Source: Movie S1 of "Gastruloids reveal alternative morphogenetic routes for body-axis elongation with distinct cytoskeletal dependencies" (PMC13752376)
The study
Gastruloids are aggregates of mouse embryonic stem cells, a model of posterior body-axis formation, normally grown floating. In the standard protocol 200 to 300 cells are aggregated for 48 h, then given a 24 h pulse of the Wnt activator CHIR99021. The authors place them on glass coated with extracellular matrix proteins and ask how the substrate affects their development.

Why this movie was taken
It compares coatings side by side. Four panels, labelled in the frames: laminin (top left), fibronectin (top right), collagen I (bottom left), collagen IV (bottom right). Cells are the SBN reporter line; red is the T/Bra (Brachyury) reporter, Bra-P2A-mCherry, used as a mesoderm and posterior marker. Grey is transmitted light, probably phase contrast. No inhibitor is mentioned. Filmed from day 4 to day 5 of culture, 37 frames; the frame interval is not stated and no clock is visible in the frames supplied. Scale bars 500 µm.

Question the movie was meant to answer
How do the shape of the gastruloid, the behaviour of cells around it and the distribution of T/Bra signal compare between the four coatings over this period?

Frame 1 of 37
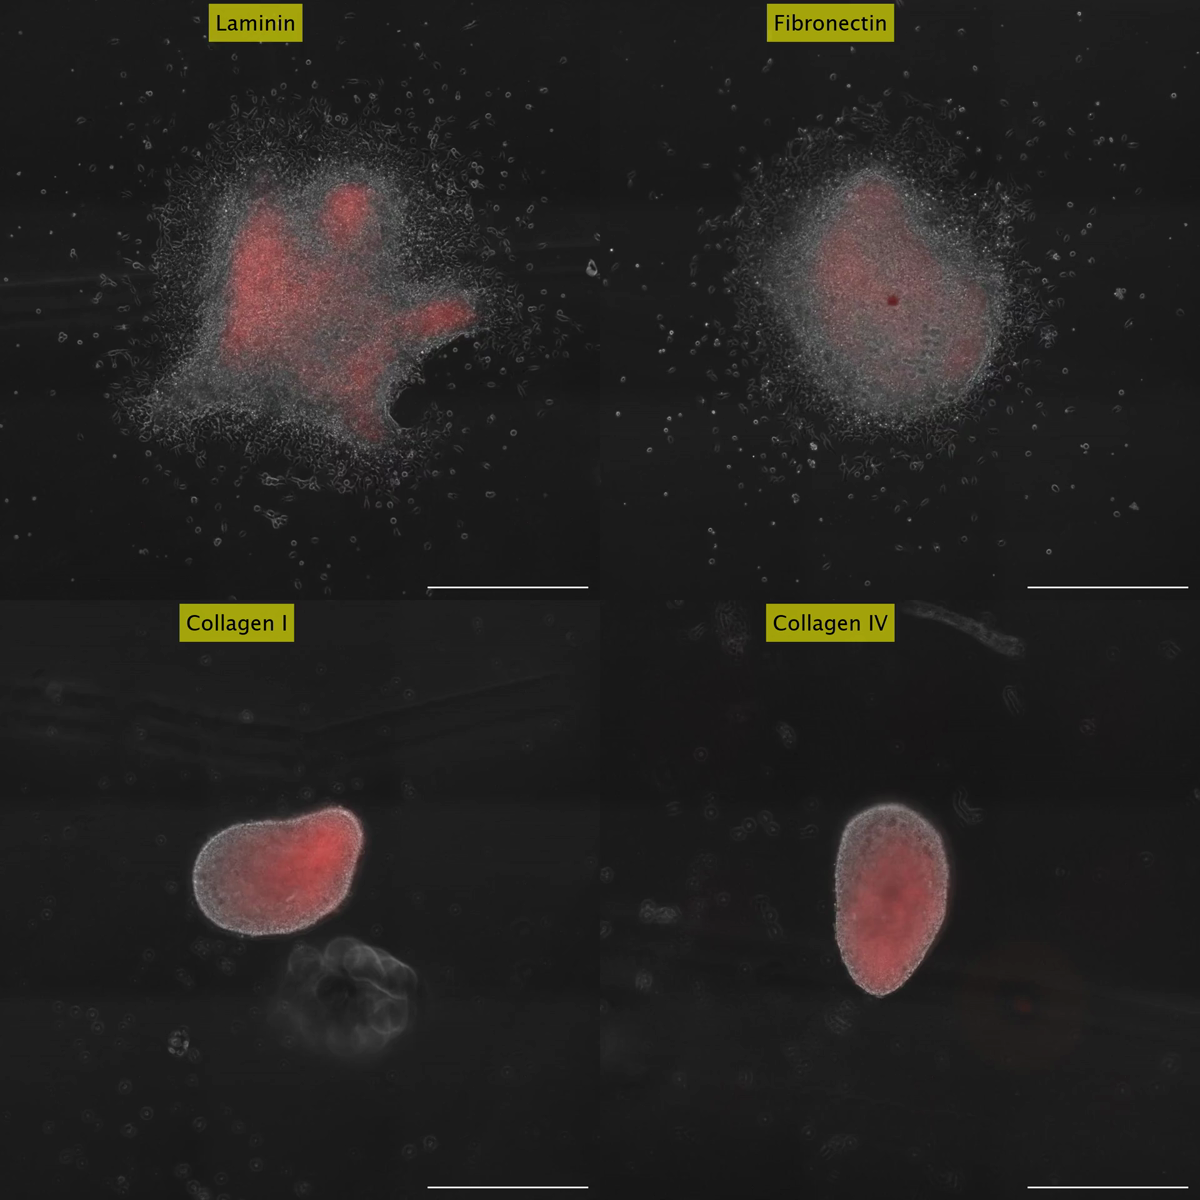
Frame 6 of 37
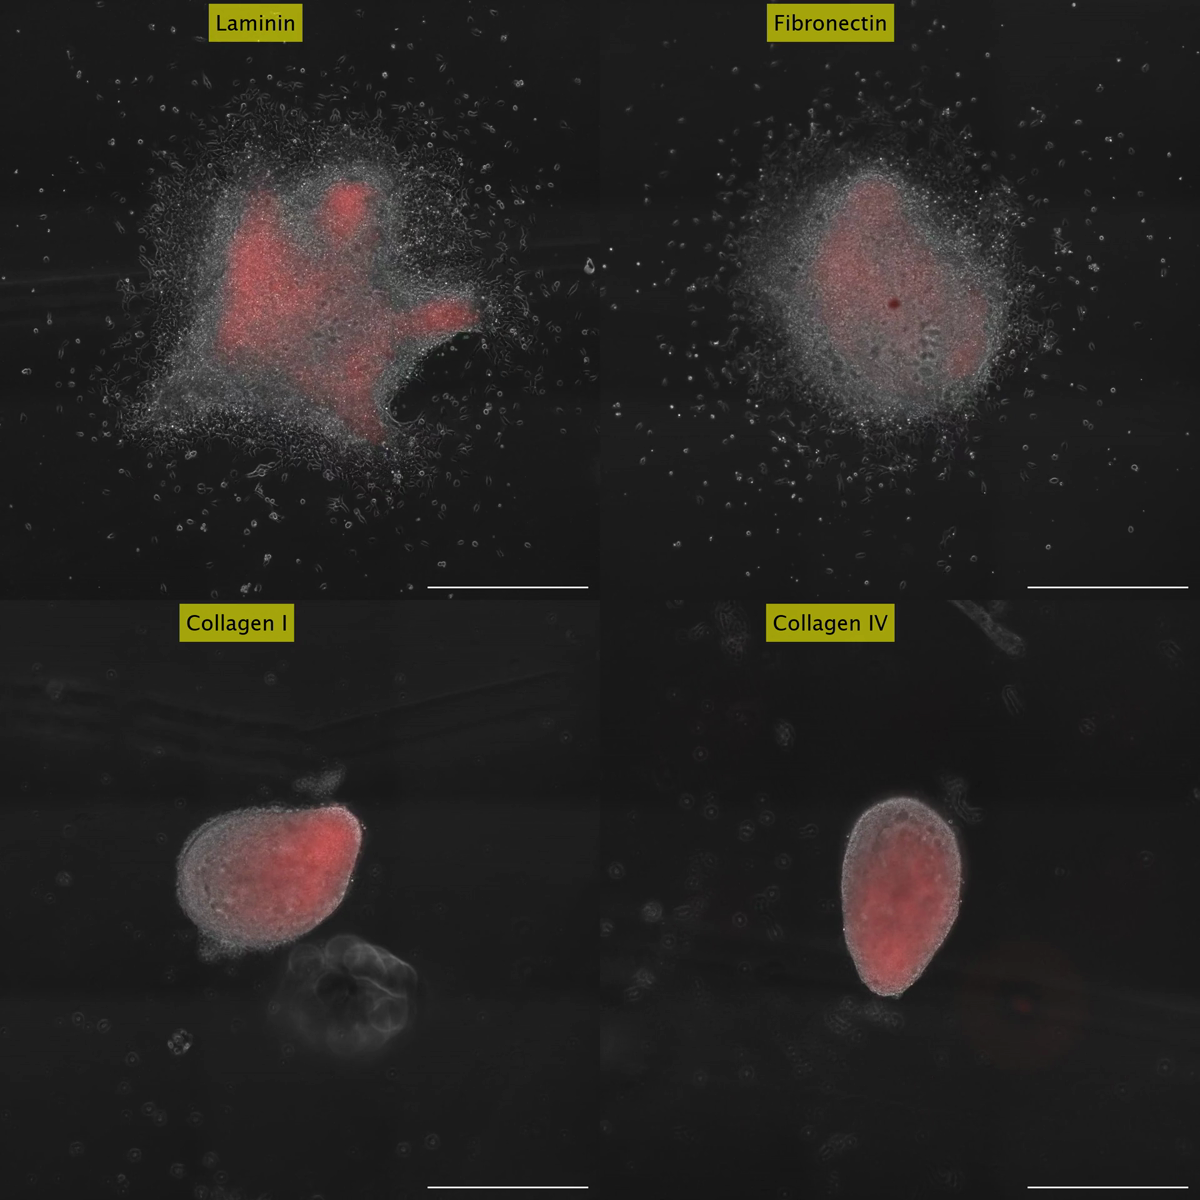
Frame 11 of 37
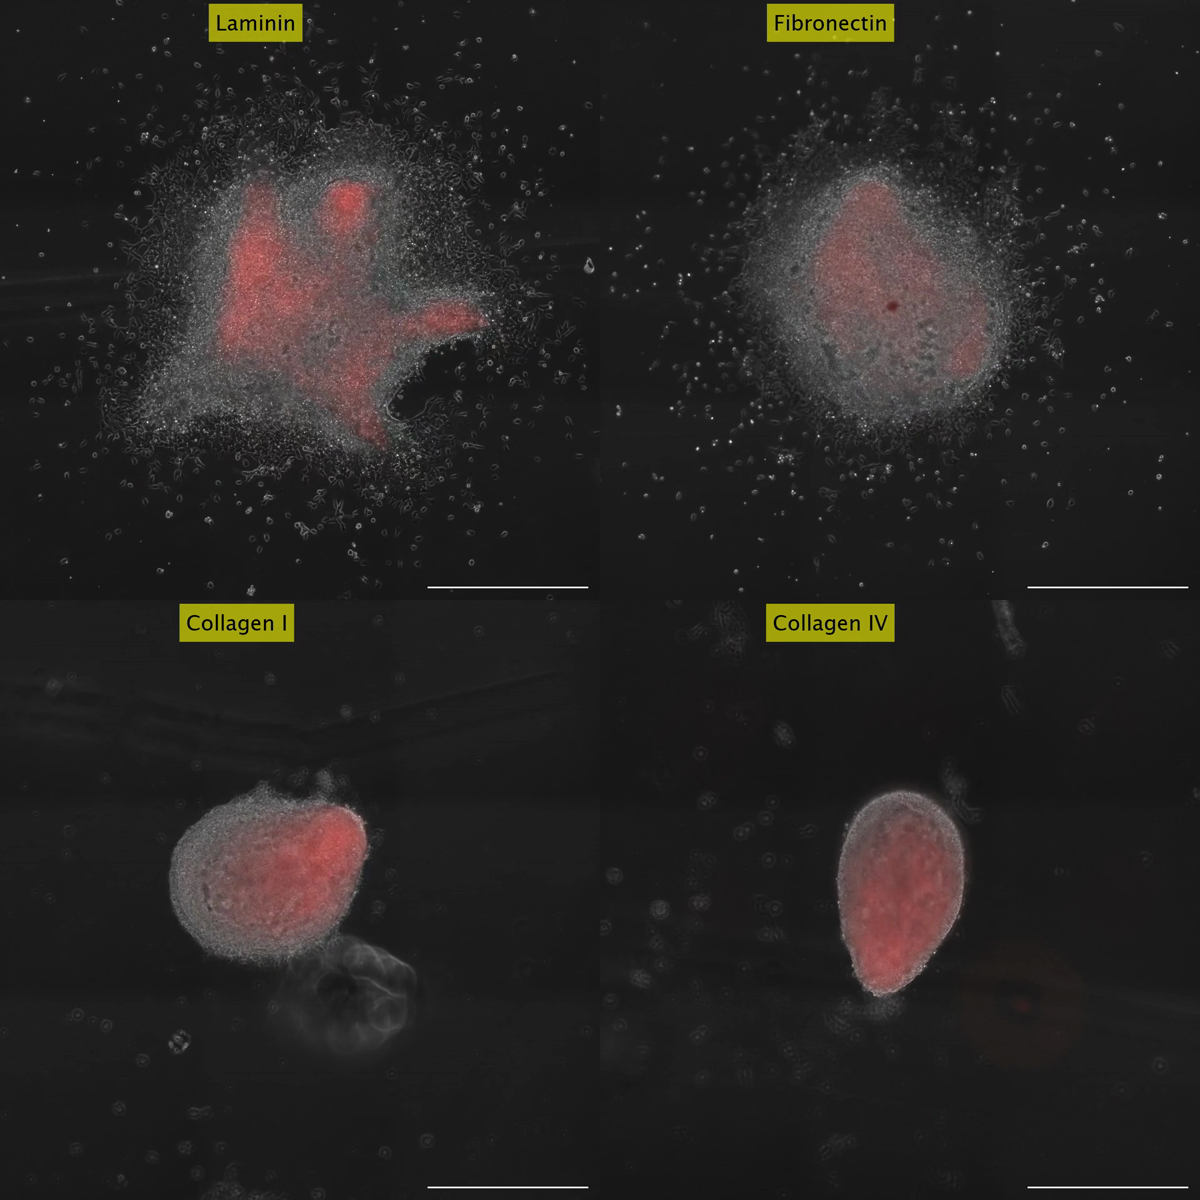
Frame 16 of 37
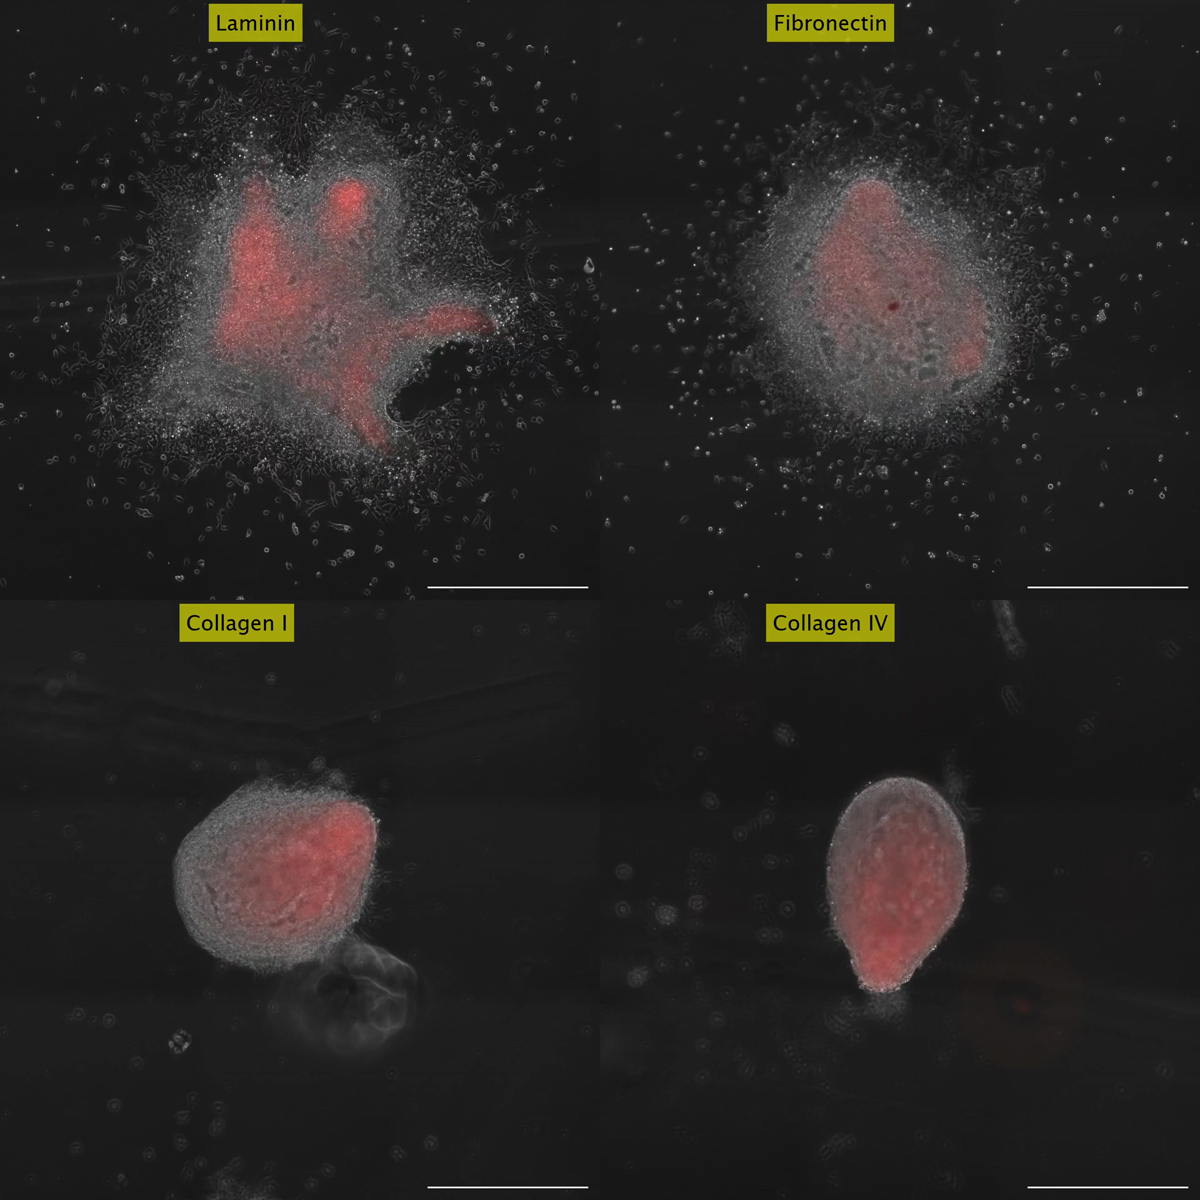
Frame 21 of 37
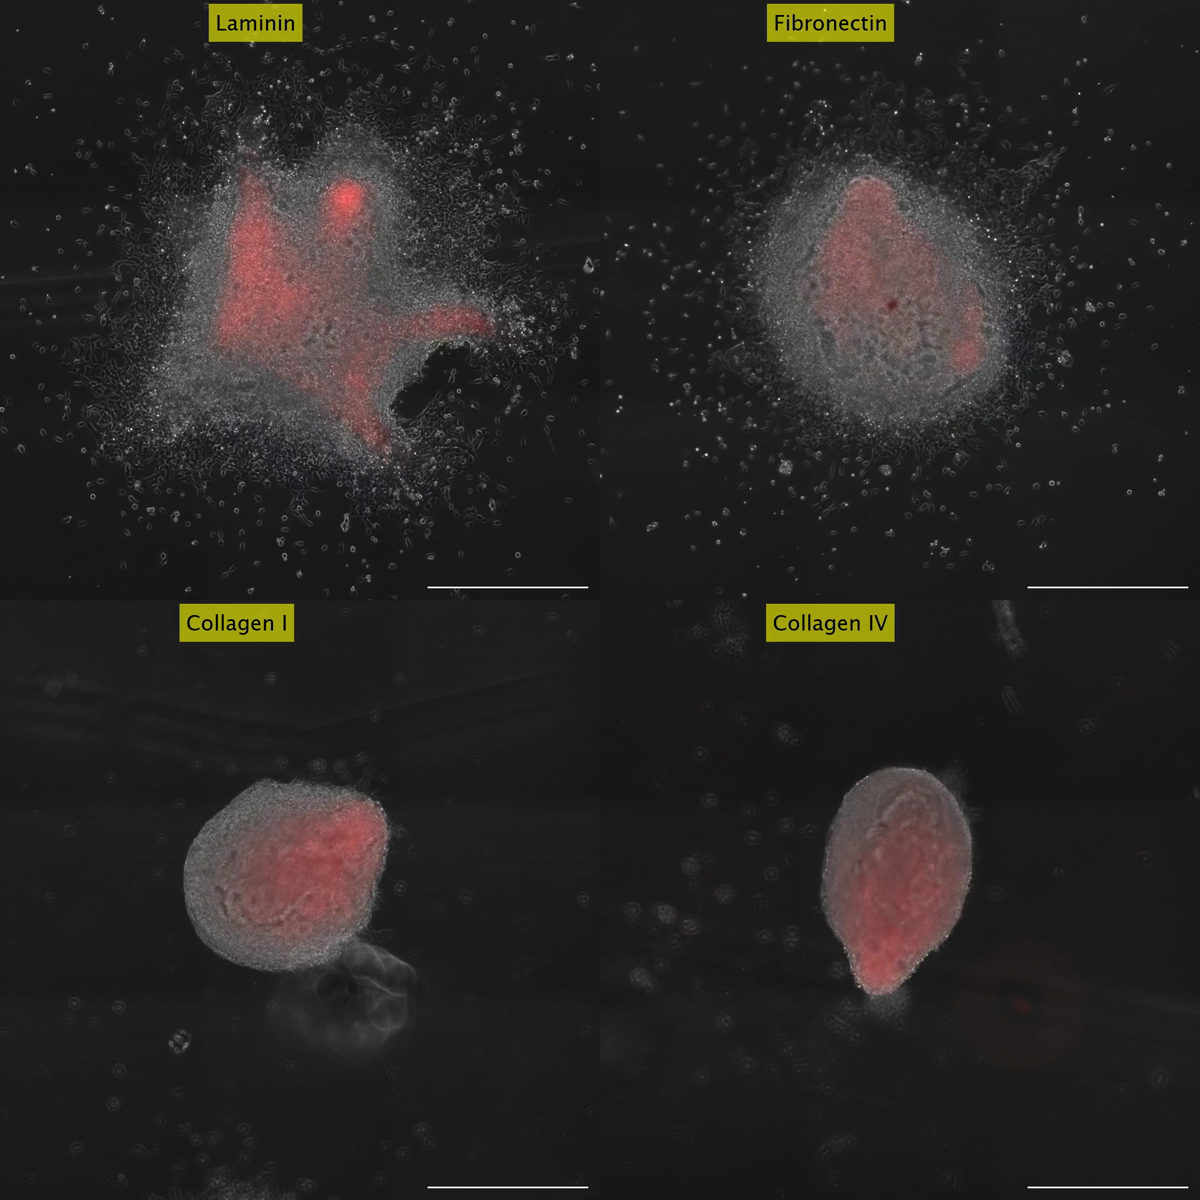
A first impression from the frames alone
A broad T/Bra field resolves into small bright foci on spread and unspread gastruloids alike. Seen: on fibronectin a weak, broad T/Bra zone becomes a bright nub plus an edge patch while the core fades. On laminin the compact patch brightens and rounds up while tissue around it does not. On collagen IV the pole stays marked as the body becomes T/Bra-poor. Inference: T/Bra may be concentrated by a local process such as cell sorting, or local Wnt/Nodal/FGF maintenance with loss elsewhere, that does not need the aggregate to stay compact. The substrate would then set how many foci form and whether they grow out, not whether focusing occurs. Tissue thickening could mimic brightening, and there is one gastruloid per coating.

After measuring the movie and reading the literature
Mesoderm marker sharpens at some, not all, sites
Between day 4 and day 5 some already visible patches of a red mesoderm marker brighten on one laminin and one fibronectin gastruloid, but the tip on collagen I fades, the tip on collagen IV only holds its level, and patches on an untreated laminin gastruloid in another movie do not clearly brighten.

What the movie cannot settle comes first. There is one gastruloid per coating, no nuclear channel and no depth, and the Methods describe a widefield system for time-lapse. Brighter could therefore mean thicker. In the one other T/Bra movie, the untreated laminin gastruloid gives no clear repeat: 0 of 3 followed sites brighten by more than a quarter.

The first reader proposed that a broad Brachyury field resolves into bright spots on spread and unspread gastruloids alike. With moving windows, 3 of 6 cleanly followed sites brighten: the laminin patch (x2.1) and the fibronectin nub and edge patch (x3.0, x2.1). A laminin arm halves, the collagen IV pole stays level and the collagen I pole falls to 0.6. So 2 of 4 gastruloids brighten, both spread ones, and 'alike' is not supported. On collagen I the bright area nearly doubles while total signal is unchanged, as expected of a thick body flattening (inference). Both collagen bodies were polarised before filming began.

'Resolves' is also too strong. Most maxima are there at frame 1, and counts change little or depend on the threshold. The laminin patch does tighten, its half-max area falling by 44%; the fibronectin nub brightens at constant width, and only the lower core of that gastruloid fades.

The signal changes are not display artefacts: the overlay is additive, clipping is slight and neighbouring regions diverge. In Movie S4, 5 of 7 followed tips on two CK666-treated gastruloids brighten, and mean body signal falls in all three gastruloids, control included. That is consistent with T/Bra being kept at posterior tips and lost elsewhere, under a drug that changes stream migration.

Cause is untested. The nub gains more than the fading lower core loses, so a shift of signal from there is insufficient. Inflow is not significant at the laminin patch and appears at the nub only at the widest radius; early frames track too poorly for a firm null.

The paper already reports coalescence of T/Bra cells into multiple poles on laminin, counts T/Bra-positive protrusions there and shows T/Bra falling from day 4 to 5. Sorting with signalling is the published proposal for floating gastruloids. What is left is small: two T/Bra sites on one fibronectin gastruloid, where the text speaks of a single elongating pole, and unequal fates of sites. The main figures could not be viewed, so even this may be shown there.

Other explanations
1. Thickening, doming or focus with little change per cell: 40% as the main cause at any one site; not excluded. For: widefield imaging; the nub gains a sharp domed edge by frames 25-37; patch area halves as its peak doubles; collagen I dims as it flattens with total conserved. Against: summed signal in the patch and nub rises, though scatter and collection limit that test.
2. Sorting or inflow: contributor, about 40%, undecided. Laminin patch -0.10±0.07 and -0.05±0.07 px/frame (r=18, 30), r=45 +0.10±0.10; nub -0.02±0.08, -0.17±0.09 and only at r=45 -0.52±0.11; fibronectin edge none. A synthetic contraction was recovered (-0.296 v -0.3). Early-frame matching is poor (NCC 0.2-0.6 in laminin), so a null is weak.
3. Focusing that happens regardless of spreading (first reader): 10%. 2 of 4 coatings brighten, 1 holds, 1 fades. Collagen bodies are polarised at frame 1, so earlier focusing is possible but unseen.
4. Lamp, bleaching or display drift: below 5%; sites in one panel move in opposite directions.

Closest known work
Nearest: PMC13752376 (source, opened), T/Bra coalescence into several poles on laminin; left over is only two T/Bra sites on one fibronectin gastruloid and unequal day 4-5 fates of sites. PMC9033300 (opened): T-Bra pole at day 4 from homogeneous day 3 in floating aggregates, with tissue flows; same broad-to-pole change, differs in no substrate. PMC11607688 (opened): polarisation with aggregate-wide gain and loss of T and motile T+ cells, 'a combination of sorting and signalling may lead to polarization'; the first reader's mechanism, floating. PMC5702072 (opened): T/Bra localised to one end through Wnt/Nodal, non-adherent. PMC12621816 (opened by keyword, no match). Searches 22-24, 28-30, 34, 35 found no other paper on T/Bra foci in ECM-plated gastruloids; they cover titles and abstracts only.

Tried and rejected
Overlay mixing or saturation as the source: rejected. Lamp drift or bleaching: rejected. Dark spot on fibronectin as a brightness reference: rejected, falls 59 -> 36 and moves with tissue. Fixed-box S4 tips as replicates: replaced by moving windows, which removed the claim that S4 simply repeats the finding. My earlier statements that the stationary laminin patch brightens most, and that foci are stationary while arms fade: withdrawn, the nub rises more and elongating tips also brighten. One common rule for four coatings: rejected.

